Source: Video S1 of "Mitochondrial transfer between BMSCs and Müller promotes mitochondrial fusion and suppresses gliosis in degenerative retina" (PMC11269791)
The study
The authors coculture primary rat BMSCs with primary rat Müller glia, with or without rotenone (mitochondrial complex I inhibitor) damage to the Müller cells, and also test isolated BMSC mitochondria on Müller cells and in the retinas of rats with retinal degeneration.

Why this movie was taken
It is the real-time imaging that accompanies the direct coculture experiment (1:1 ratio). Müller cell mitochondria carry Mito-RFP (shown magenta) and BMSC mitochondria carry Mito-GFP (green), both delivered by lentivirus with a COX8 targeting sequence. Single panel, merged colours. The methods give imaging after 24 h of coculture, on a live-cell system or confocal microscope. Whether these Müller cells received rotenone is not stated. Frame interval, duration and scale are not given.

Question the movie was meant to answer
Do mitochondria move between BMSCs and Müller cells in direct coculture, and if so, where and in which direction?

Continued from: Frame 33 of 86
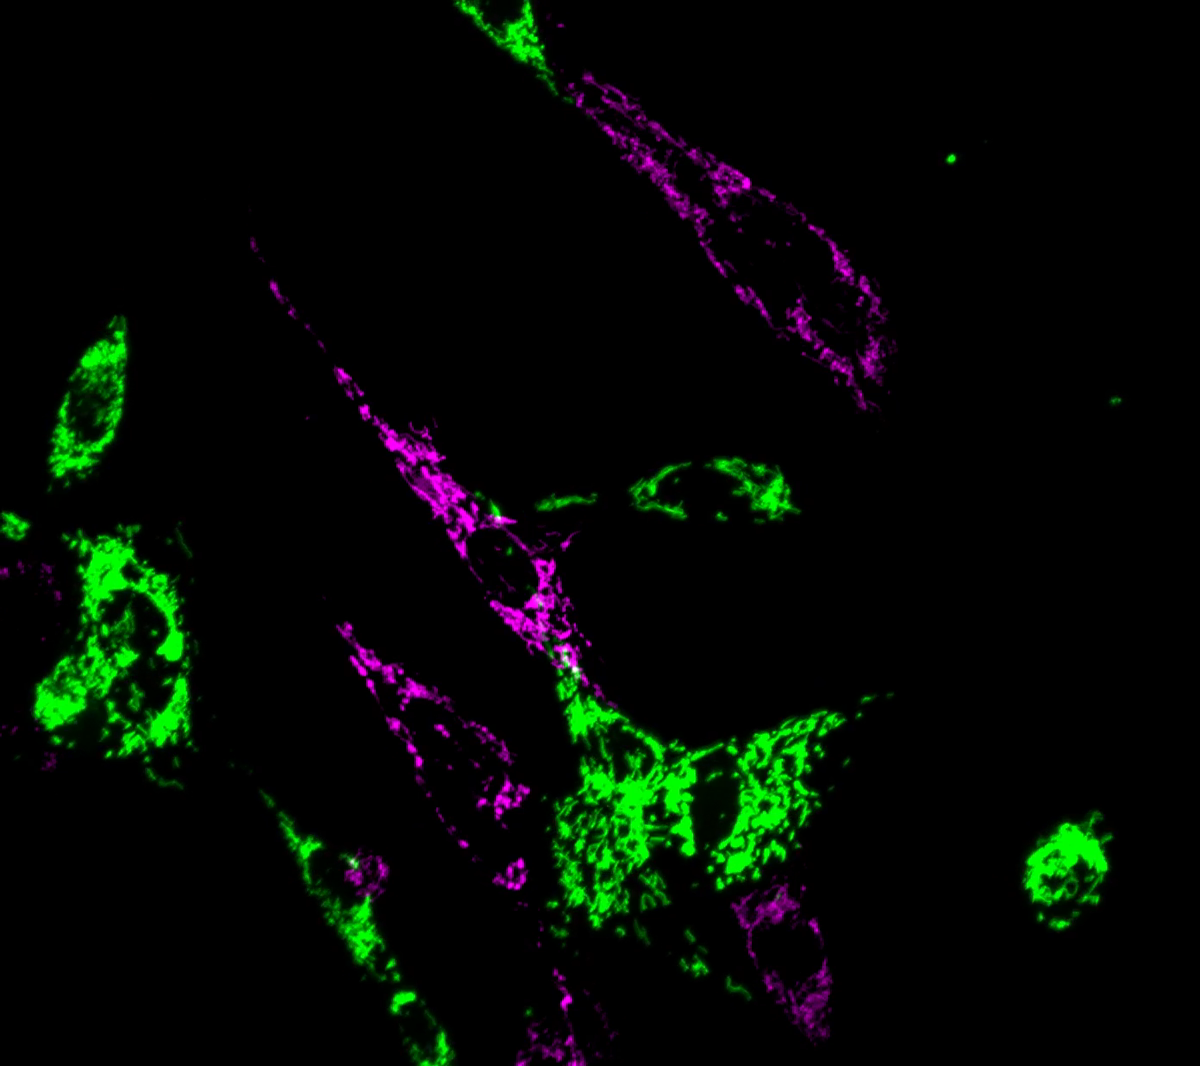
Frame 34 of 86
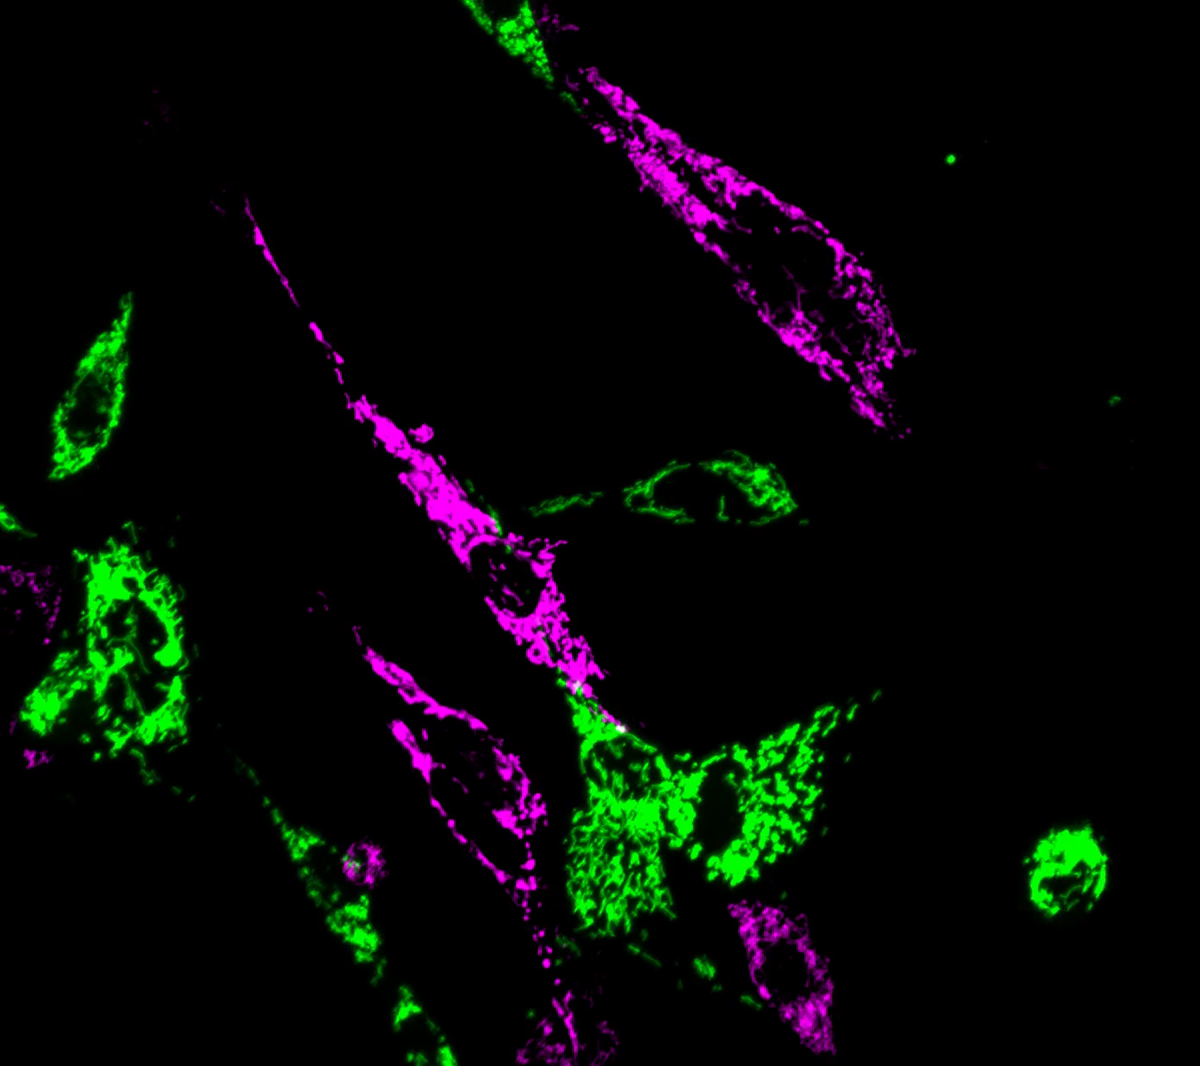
The cells have not rearranged; the recording has returned to its start. Frame 34 is the same image as frame 10 in every cell, and the jump from frame 33 matches the jump from frame 9 to frame 10. The return of bright Mito-RFP in most Müller cells is the less-bleached beginning of the recording, and the apparent narrowing of the BMSC's lower lobe and shift of the contact are also produced by the jump.

The replay confirms the starting state. One long Mito-GFP rod lies in the Müller network beyond the BMSC tip, and a resident Mito-GFP body sits beside the nucleus, mostly without Mito-RFP. The short BMSC mitochondrion is absent from the nuclear edge because this moment comes before it left the BMSC tip; it has not been lost or degraded.

The Müller strand ending in a double-labelled spot along the BMSC margin is likewise the same structure as in frame 10, so it is not a second forward movement of the Müller cell or evidence that overlap there recurs.

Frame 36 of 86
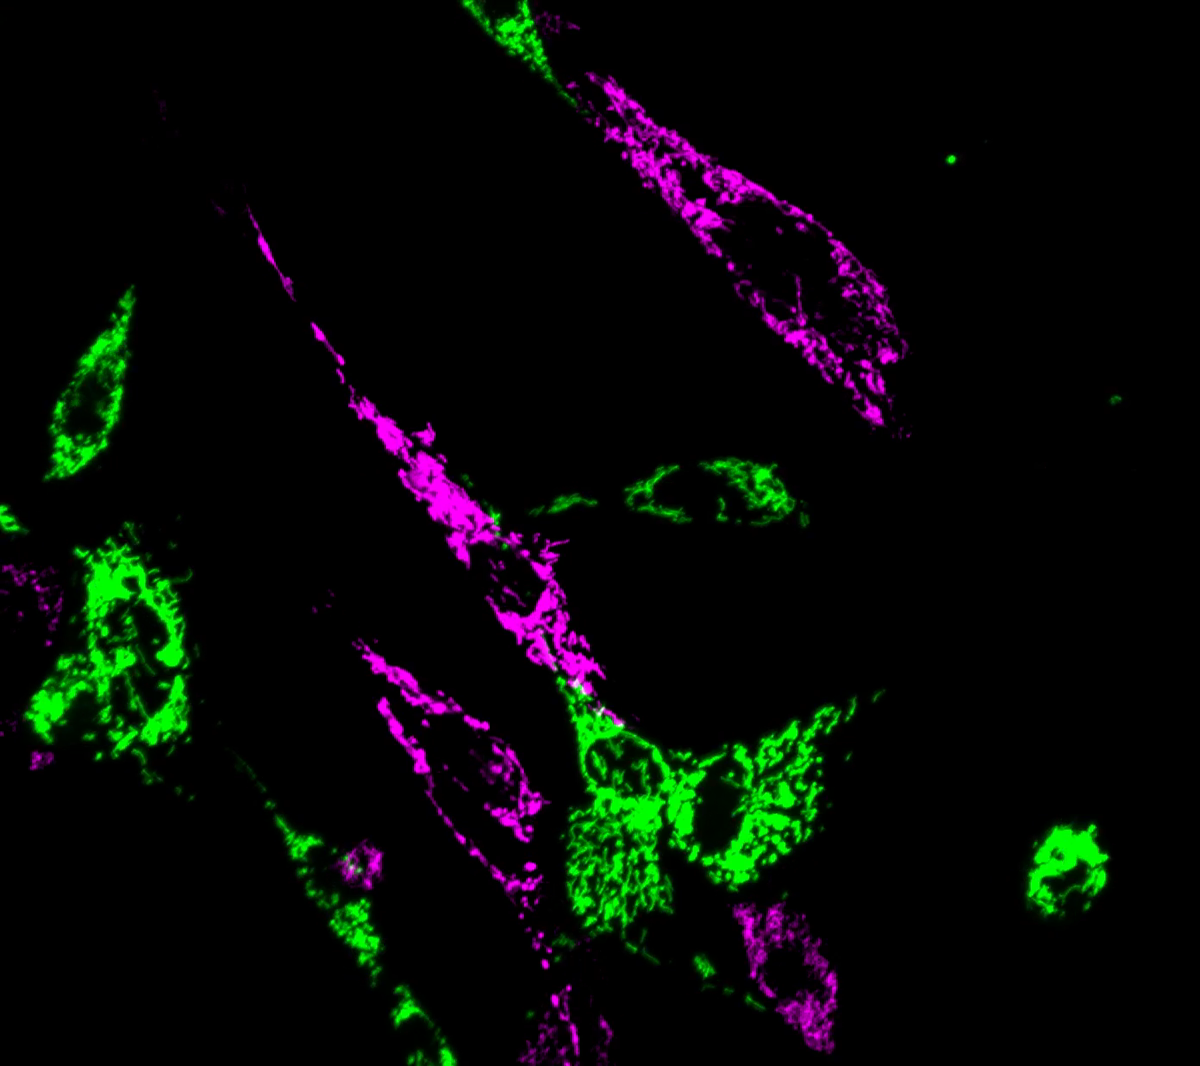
The cells show nothing new here, because frames 35 and 36 replay frames 11 and 12. The middle double-labelled site along the Müller strand, the shrinking spot farther along the BMSC margin and the thickened side mitochondrion are those same events and do not count as a second occurrence. One cycle of overlap spreading along this border has been recorded, so its repetition cannot be used to argue for mitochondria sliding in and out of register.

The faint Mito-GFP just inward of the BMSC tip is the long rod that lies in the Müller network from the start of the recording. It keeps its place, which fits a BMSC mitochondrion in a process laid along the Müller cell, or one taken up before filming. It is a different object from the short mitochondrion that later leaves the tip.

Beside the nucleus, the resident Mito-GFP body still carries little Mito-RFP at this point of the recording.

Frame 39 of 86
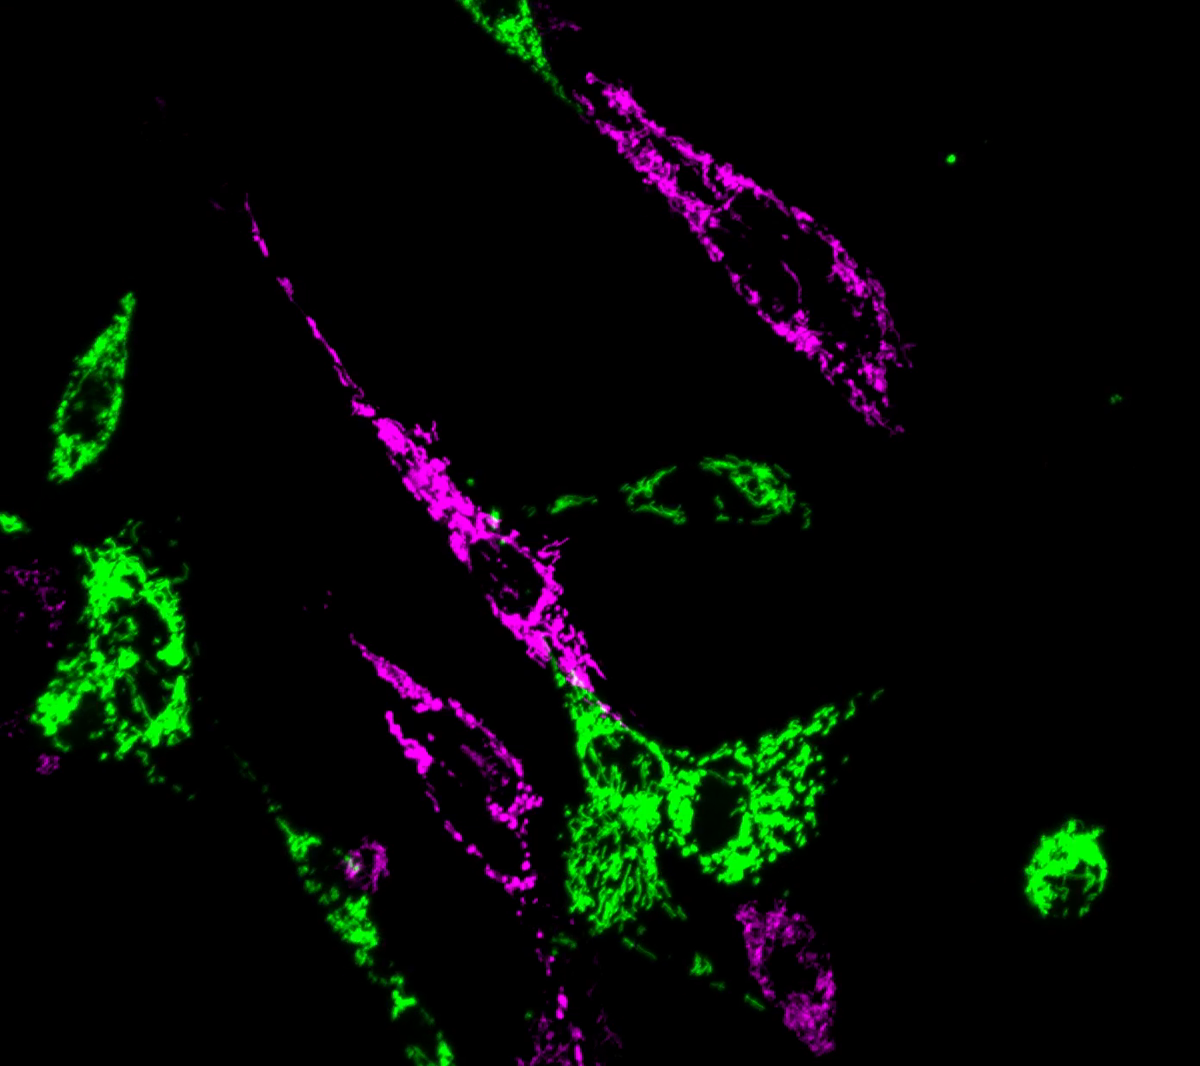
Müller mitochondria come to lie over the Mito-GFP body beside the central Müller cell's nucleus, and the replay adds one new moment of that process. Frames 38 and 39 repeat frames 13 and 15, but frame 37 falls between frames 12 and 13 and had not been shown before. In it Mito-RFP over the body is intermediate, between its low level in frame 12 and its higher level in frame 13, while Mito-GFP hardly changes and the body keeps its place. Müller mitochondria therefore approach gradually over a resident organelle; nothing arrives from the side BMSC, whose thin leading end is reduced to a faint speck.

The rest is the sequence already seen. The margin sites weaken as the Müller strand thins, and the tip site persists. This is not an independent second cycle, so it adds no weight to the idea of repeated sliding.

The main BMSC's lower lobe lines some mitochondria into threads, suggesting alignment on microtubules. The central Müller cell's distal process becomes more beaded, a shape change that remains when the dimming of Mito-RFP is allowed for.

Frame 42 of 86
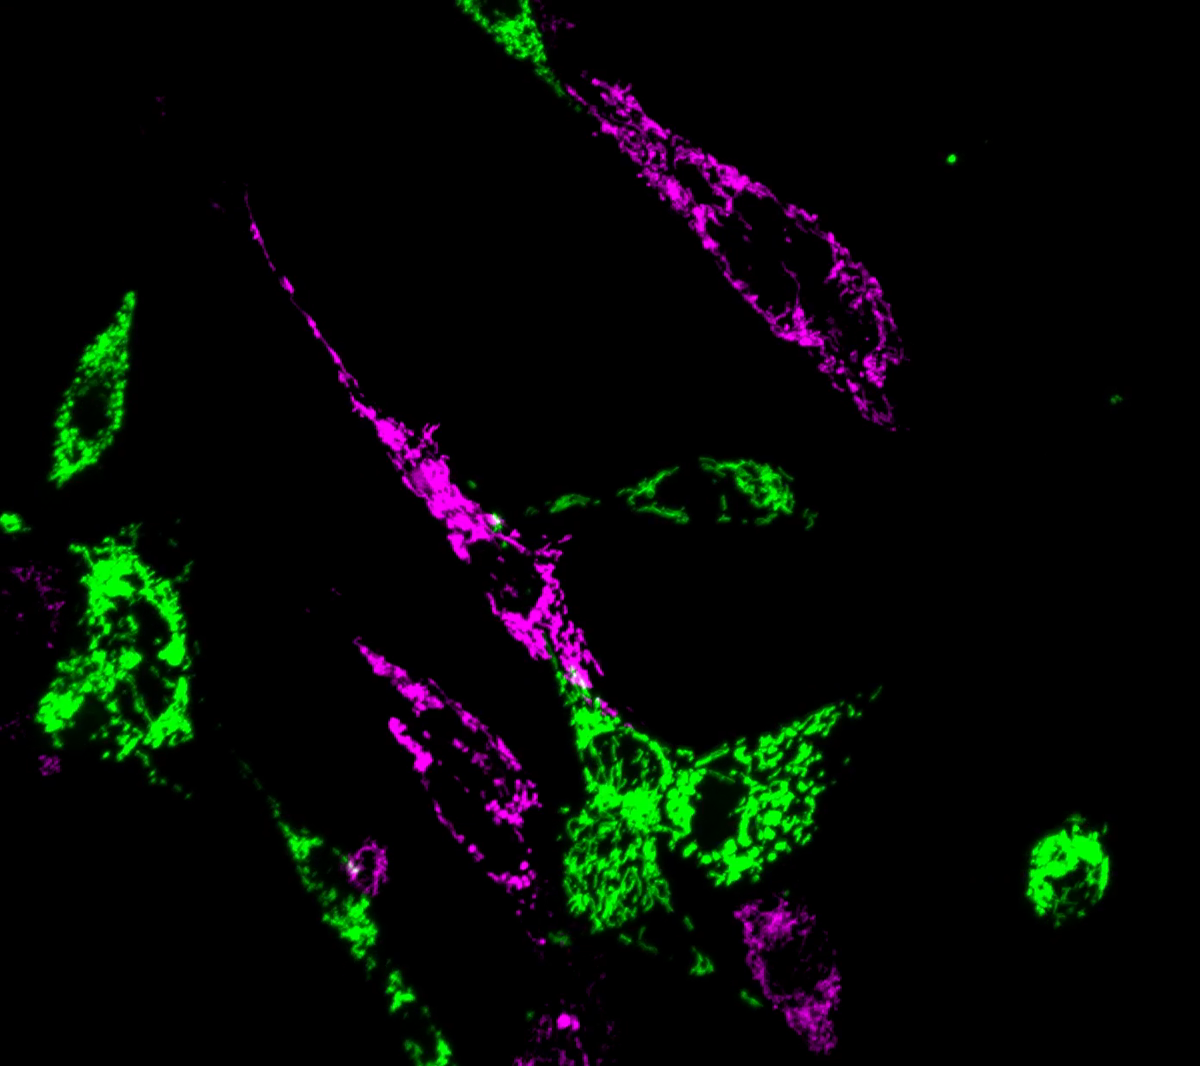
The cells show nothing new here, because frames 40, 41 and 42 replay frames 16, 17 and 18. The brightening and lengthening of the tip site, the mostly single-labelled Müller pieces along the BMSC margin and the persistent site beside the nucleus are the events already seen, so they do not strengthen the case for either a shared organelle or repeated sliding.

Seen a second time, the tip cluster still holds all of its Mito-GFP at this point: only the long, stationary rod lies farther into the Müller network, and no short mitochondrion has yet separated and moved inward. This fixes the starting point for the organelle that leaves the tip in frame 19.

Beside the nucleus, Mito-RFP and Mito-GFP both stay high over the same body, which fits Müller mitochondria resting against it. The side BMSC's separate mitochondrion hardly moves and the gap stays open.

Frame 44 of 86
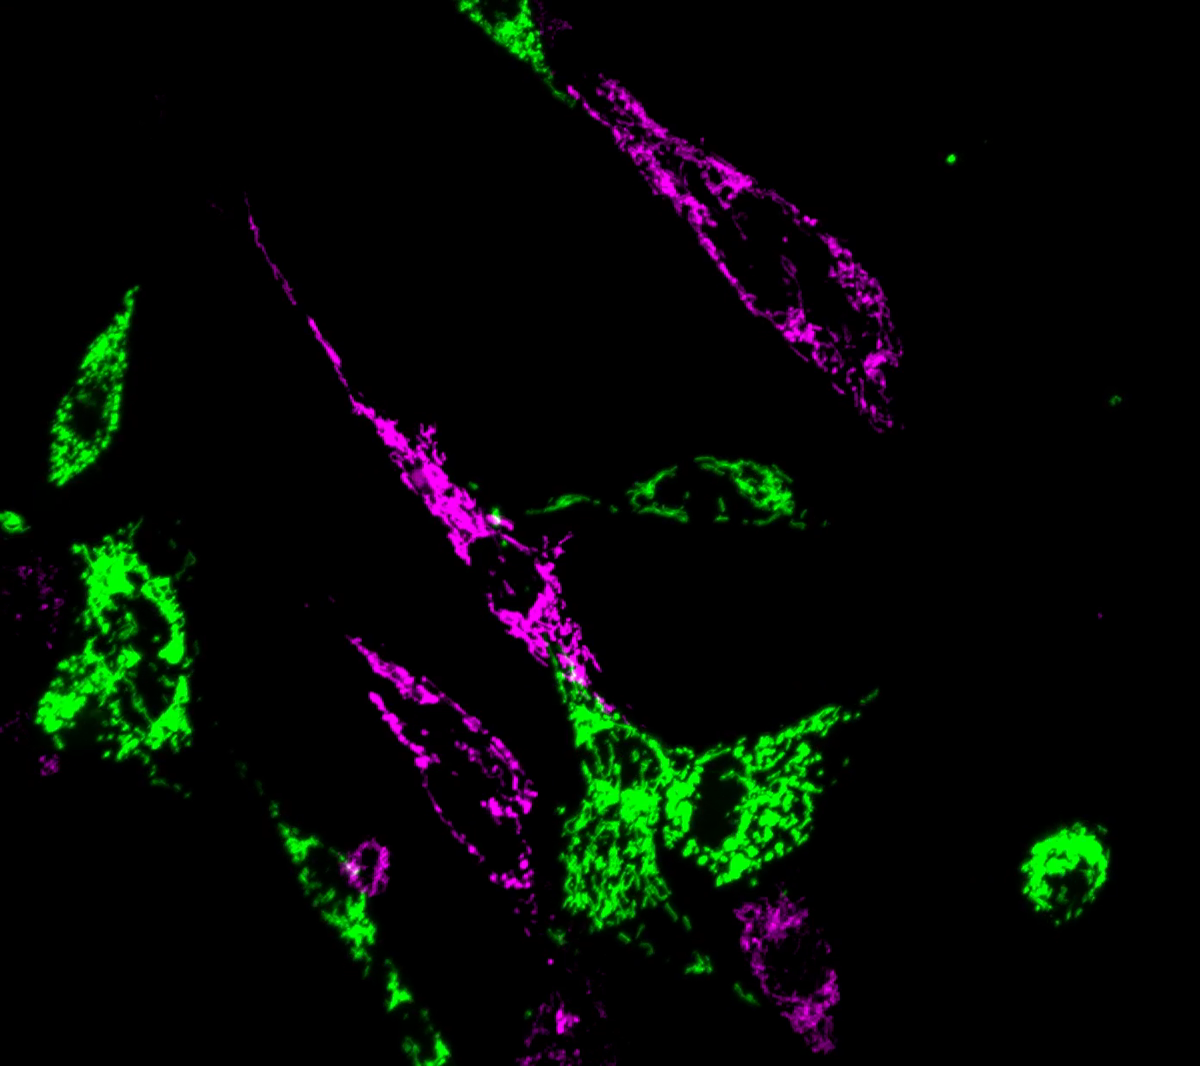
The main BMSC is drawing out the thin mitochondrion that enters the central Müller cell's territory, and the replay adds a new moment of it. Frame 44 repeats frame 20, but frame 43 falls between frames 19 and 20 and had not been shown before. In it the slender Mito-GFP extension is longer than in frame 19 and still joined to the tip cluster, before curving farther inward by frame 44. The organelle therefore grows out from the BMSC cluster as one continuous tubule, which supports the BMSC as its source and the Müller nucleus as its direction. It does not show whether a membrane is crossed. The loosening of the tip site is the departure of this tubule.

The side BMSC's thin leading end is the reach already seen in frame 20. It fills the space between its mitochondrion and the faint speck ahead but brings the front no closer to the Müller cell.

Beads in the central Müller cell's distal process join into longer threads, probably by fusion or stretching. The neighbour's flank and the upper cell also repeat earlier changes, so they are not a second episode of spreading.

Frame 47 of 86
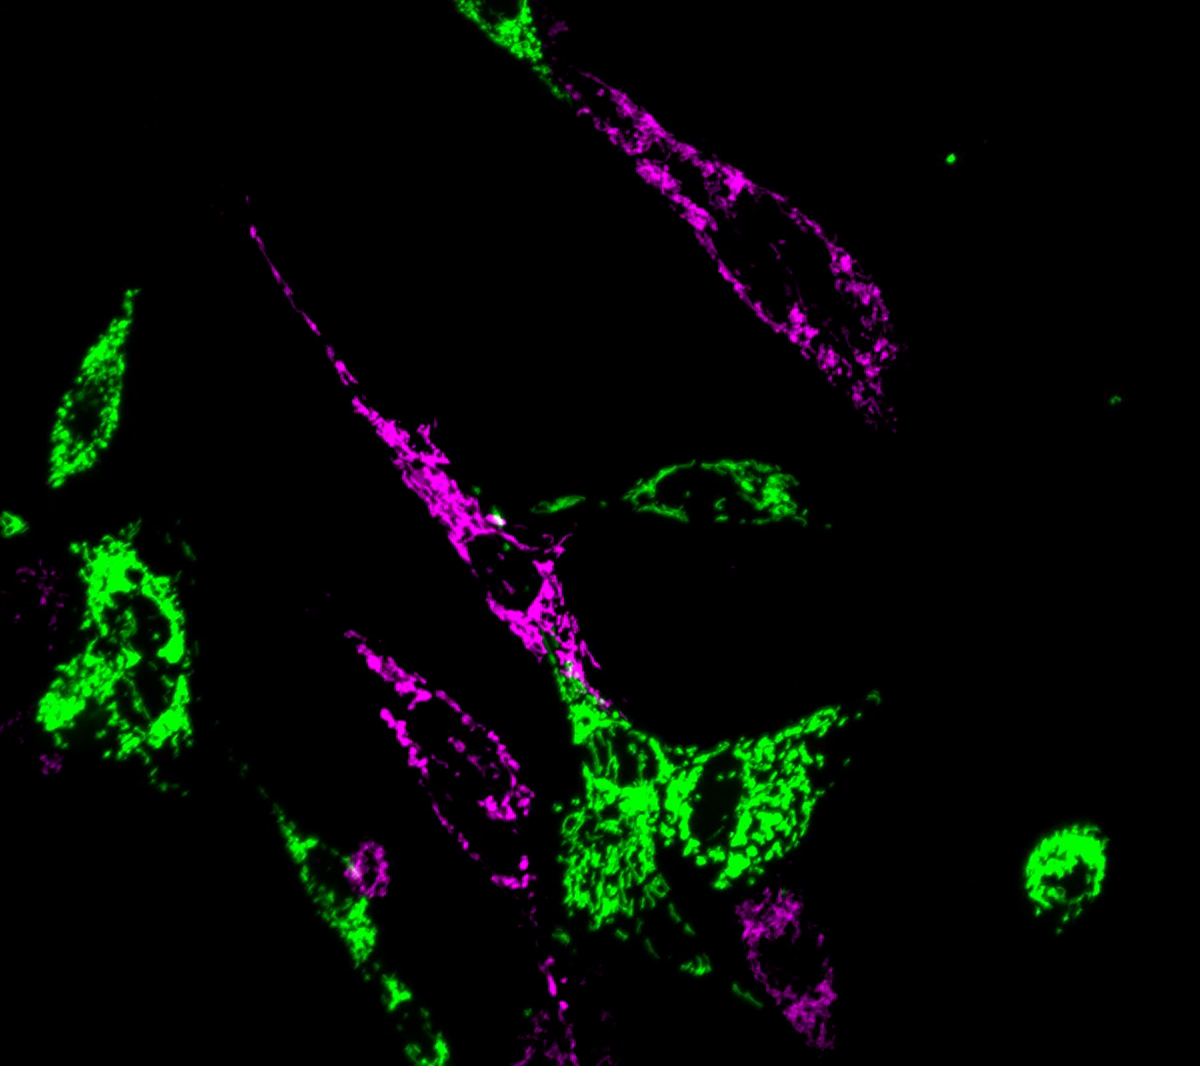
The released BMSC mitochondrion moves into the central Müller cell's territory, as in frames 21 to 23, which frames 45 to 47 replay. The short Mito-GFP rod separates from the tip and advances most of its own length beside the longer rod. Only the longer rod stays still, so the strand beside the Müller network is two organelles with different behaviour: one resident, one travelling.

The withdrawal of the side BMSC's thin leading end and the brightening of the site beside the nucleus are also the same events, so this is not a second mismatch between reach and signal. They still point the same way: Mito-RFP rises over a resident Mito-GFP body while the side process falls short of it.

The loosening of the central Müller cell's clump, the beading of its distal process and the patchier mesh of the upper cell have each been recorded once. They fit ordinary fission and transport with some bleaching, but there is no evidence here that they recur.

